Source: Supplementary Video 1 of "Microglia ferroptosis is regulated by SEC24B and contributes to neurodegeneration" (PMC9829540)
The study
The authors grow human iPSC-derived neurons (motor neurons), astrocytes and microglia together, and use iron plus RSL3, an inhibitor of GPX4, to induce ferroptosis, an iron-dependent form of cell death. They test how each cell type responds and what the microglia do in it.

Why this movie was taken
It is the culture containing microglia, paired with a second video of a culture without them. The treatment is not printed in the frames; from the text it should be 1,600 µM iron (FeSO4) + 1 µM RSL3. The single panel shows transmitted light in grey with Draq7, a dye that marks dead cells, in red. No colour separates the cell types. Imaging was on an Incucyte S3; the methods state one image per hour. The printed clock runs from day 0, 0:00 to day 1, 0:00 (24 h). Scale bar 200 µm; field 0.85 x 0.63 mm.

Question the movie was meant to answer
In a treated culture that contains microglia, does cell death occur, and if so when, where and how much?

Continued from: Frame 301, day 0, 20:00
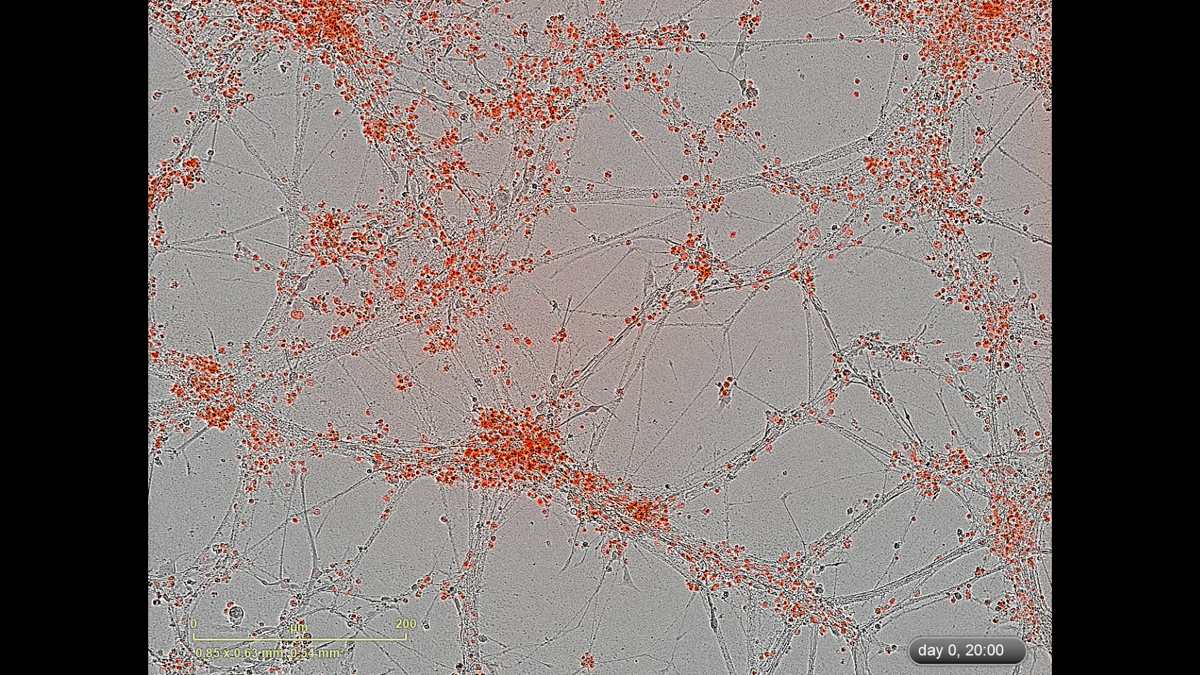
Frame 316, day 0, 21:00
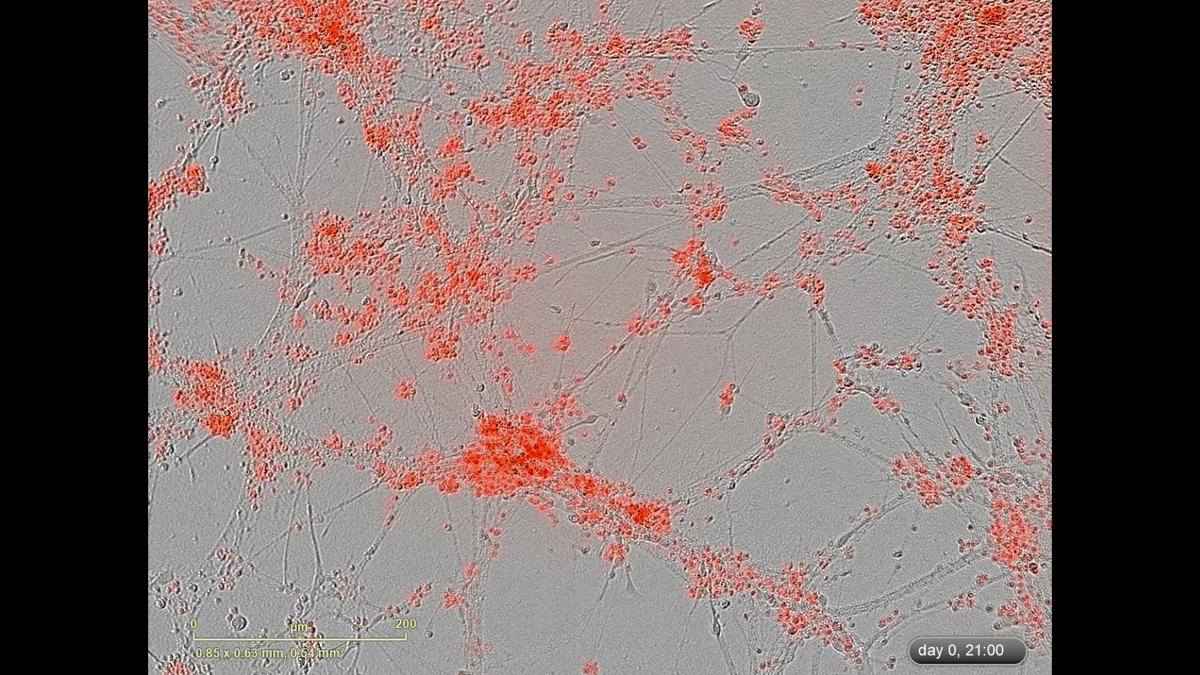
The culture appears to be nearing the end of its death wave, because few round cells are left to lose membrane integrity. A chain of cells along the right-middle neurites, only partly Draq7-positive at 20:00, is now mostly stained. Elsewhere the gain is small: the solid-looking central aggregate and broader patches largely reflect defocused dye from nuclei already stained.

Some cells still exclude Draq7: the spindle-shaped cell beside the central aggregate, the large cell on the upper-right neurites, now fully rounded, and several round cells at the lower left. The first two were flat or elongated a few hours earlier, so they are stressed and retracting rather than unaffected. They may be astrocytes, which in mixed rodent glial cultures outlived microglia under RSL3 [PMC10840184], or simply be failing later.

Some fine neurites above the central aggregate remain beaded despite the softer focus, and fine fibres at the left stay lumpy, supporting local axonal degeneration; others look smoother, so the widespread granularity at 20:00 was partly focus. The main cables still span their gaps, perhaps as dead scaffolds. Stained groups on the open-ground neurites persist, so microglial clearance remains undetectable there.

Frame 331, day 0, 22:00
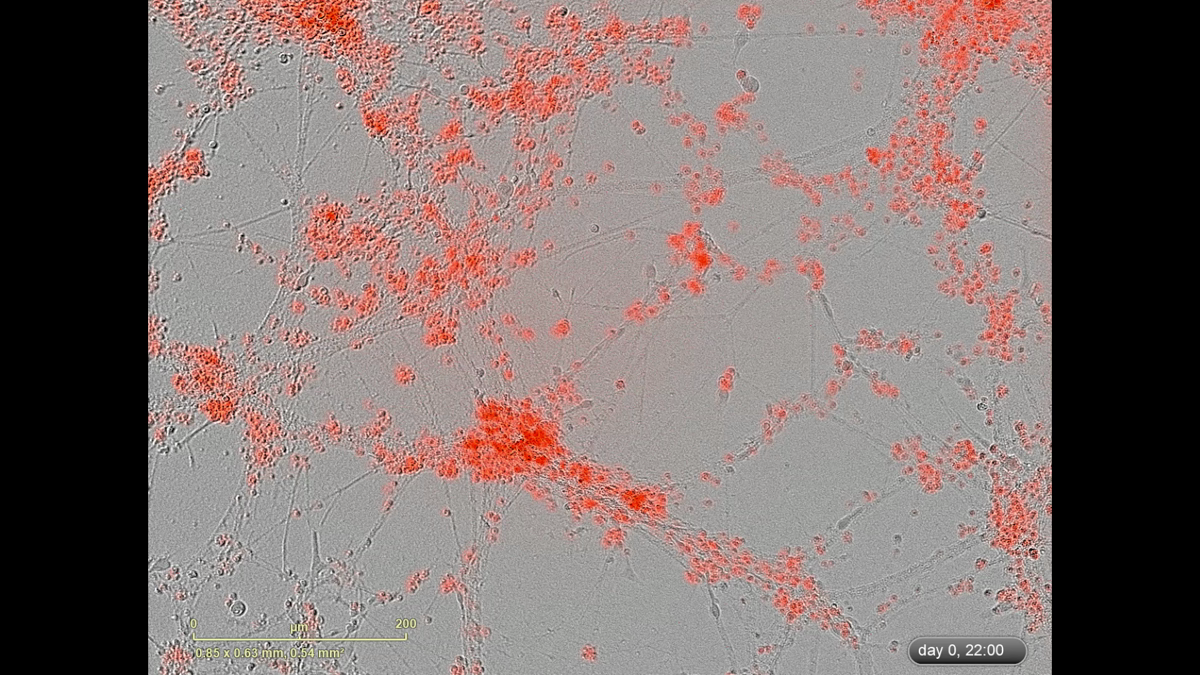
The death wave has effectively reached a plateau: I can find no group of cells that clearly gains Draq7 between 21:00 and 22:00. The same nuclei stay stained in the central aggregate, the far-left node and the right-hand network, which fits a culture that has used up most of its susceptible cells. A plateau in Draq7 does not show that lipid peroxidation has stopped, only that few intact membranes remain to fail.

The holdouts persist, including the spindle-shaped cell beside the central aggregate, the large round cell on the upper-right neurites and a large round cell at the lower left. Surviving another hour makes a real difference in tolerance somewhat more plausible, perhaps through better iron storage or GPX4-independent defences, but their identity remains unknown.

The cables look fainter on the right but still trace their earlier courses, so this is mainly focus rather than new axon loss. Dead groups on the open-ground neurites stay put, again without detectable clearance.

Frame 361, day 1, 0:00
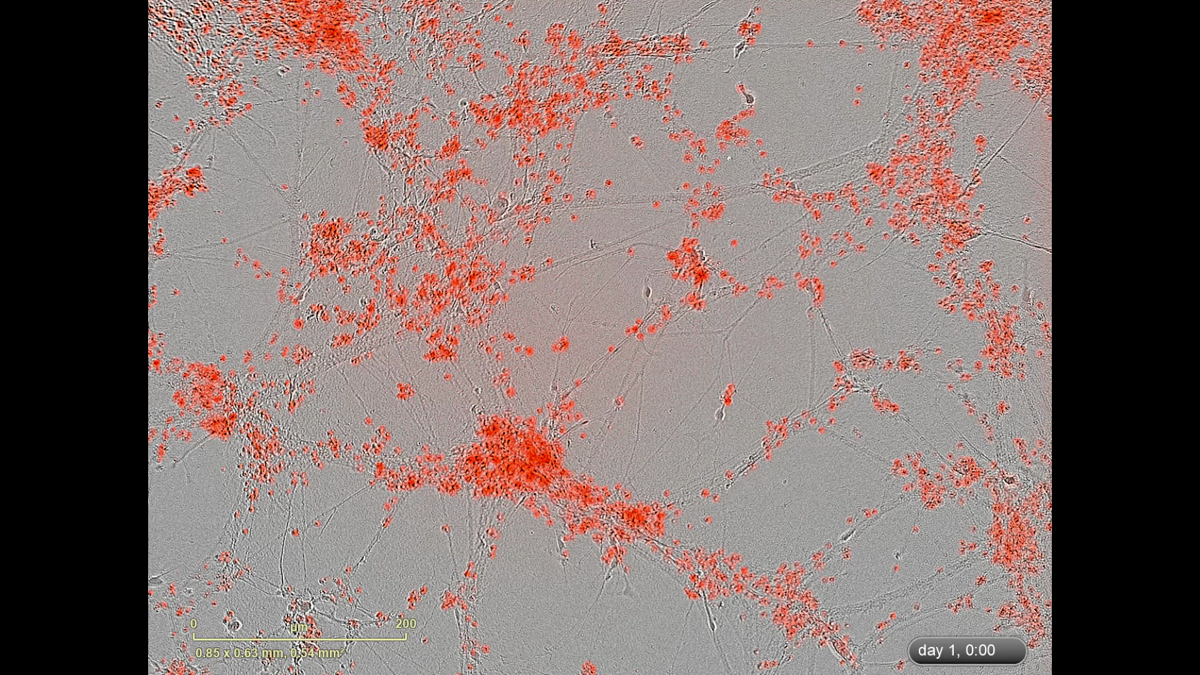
The culture ends the day with nearly all of its compact round cells dead, and the plateau broadly holds. The aggregates gain no clear new Draq7 territory by 23:00; at 24:00 sharper focus separates their signal into single nuclei, and I find dye in about 98% of the dark round cells that can be resolved. Signal still grows at the lower left, and a few more cells stain there and on the upper-right neurite, so stragglers may still be failing, though focus could also reveal weak dye.

The holdouts may be succumbing too. The large round cell on the upper-right neurites, intact at 23:00, is a small dark remnant at 24:00, and the spindle-shaped cell beside the central aggregate looks thinner. Neither clearly takes up Draq7, so collapse, retraction and focus remain possible. A few other large, pale, rounded cells still exclude the dye.

The main cables still span their gaps and corpses persist, so axonal scaffolds outlast cell bodies and clearance is negligible. Microglia did not prevent widespread death. The paired culture without microglia ends its 24 hours with most cells unstained and its network intact, so the mass death seen here seems to depend on microglia, if the two cultures were treated alike.

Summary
This co-culture of neurons, astrocytes and microglia lost membrane integrity over 24 hours, slowly at first and then in a steep final phase. Iron plus RSL3 should disable GPX4's repair of lipid peroxides, leaving cells to survive on backup antioxidants until their membranes rupture and Draq7 enters. About 20 cells were dead at 0:00. Death rose by 3:00, accelerated by 6:00 and more than doubled by 9:00, largely within grape-like clusters that are probably rich in microglia. It then grew unevenly, with slow stretches at about 9:00–11:00 and 13:00–16:00. The steep phase began by 17:00 in the upper-left aggregates, reached the far-left node, central and upper-right aggregates by 18:00, and the far-right and lower networks at 19:00–21:00. The plateau from about 22:00 broadly held to 24:00. Some neurites looked beaded from 18:00, but the main cables still spanned their gaps. Large, flat cells rounded up without taking up dye. Stained corpses stayed in place, with no detectable clearance.

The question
Yes: cells die extensively in this culture. Roughly 20 stained cells at 0:00 become about 370 patchily distributed ones by 9:00, beside many unstained cells. By 20:00 about 1,500 are stained, roughly nine in ten compact round cells, and by 24:00 nearly all of those that can be resolved. Counts between sharp frames are underestimates because defocused nuclei merge, and without a total-cell marker the fractions are approximate. In the paired microglia-free culture, stained cells rise only from about 60 to 190 and most cells remain unstained at 24:00. If both received the same treatment, which is not printed, most of the death depends on microglia being present. Each condition is one field, Draq7 does not identify cell type or prove ferroptosis, and untreated controls are missing.

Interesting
1. The steep phase moves across the field rather than starting everywhere at once: the times at which regions reach half of their late rise run from upper left to lower right at about 3 µm/min, without a sharp front. Ferroptotic trigger waves in human epithelial cells travel at about 5.5 µm/min [PMC11639682], but ordered spread was not seen in every line after GPX4 inhibition. A gradient of reagent or cell density could also explain it. I am fairly sure of the order, less so of the cause. A lipid-peroxidation sensor, and liproxstatin-1 or an iron chelator added at 16:00, would test it.

2. Early death favours grape-like clusters that I do not find in the microglia-free culture, and other cells die hours later. Microglia may die first and release iron, oxidised lipid or inflammatory signals that kill neurons; in rodent cultures microglia were the most RSL3-sensitive cell type [PMC9469838], and glia under ferroptotic stress made medium toxic to neurons [PMC10840184]. I am moderately sure of the order and unsure of identities. Cell-type reporters and conditioned medium on neuron–astrocyte cultures would test it.

3. Large, pale, flat cells retract and round up from about 17:00–20:00 yet still exclude Draq7, and neurite cables outlast cell bodies although fine neurites bead. The cells could be astrocytes with better iron storage or FSP1–CoQ10 defence; the cables could be dead remnants or a slower axonal programme. Persistence is fairly certain; viability is unknown. GFAP and FSP1 staining, longer imaging, axonal ATP imaging and SARM1 deletion would distinguish these.

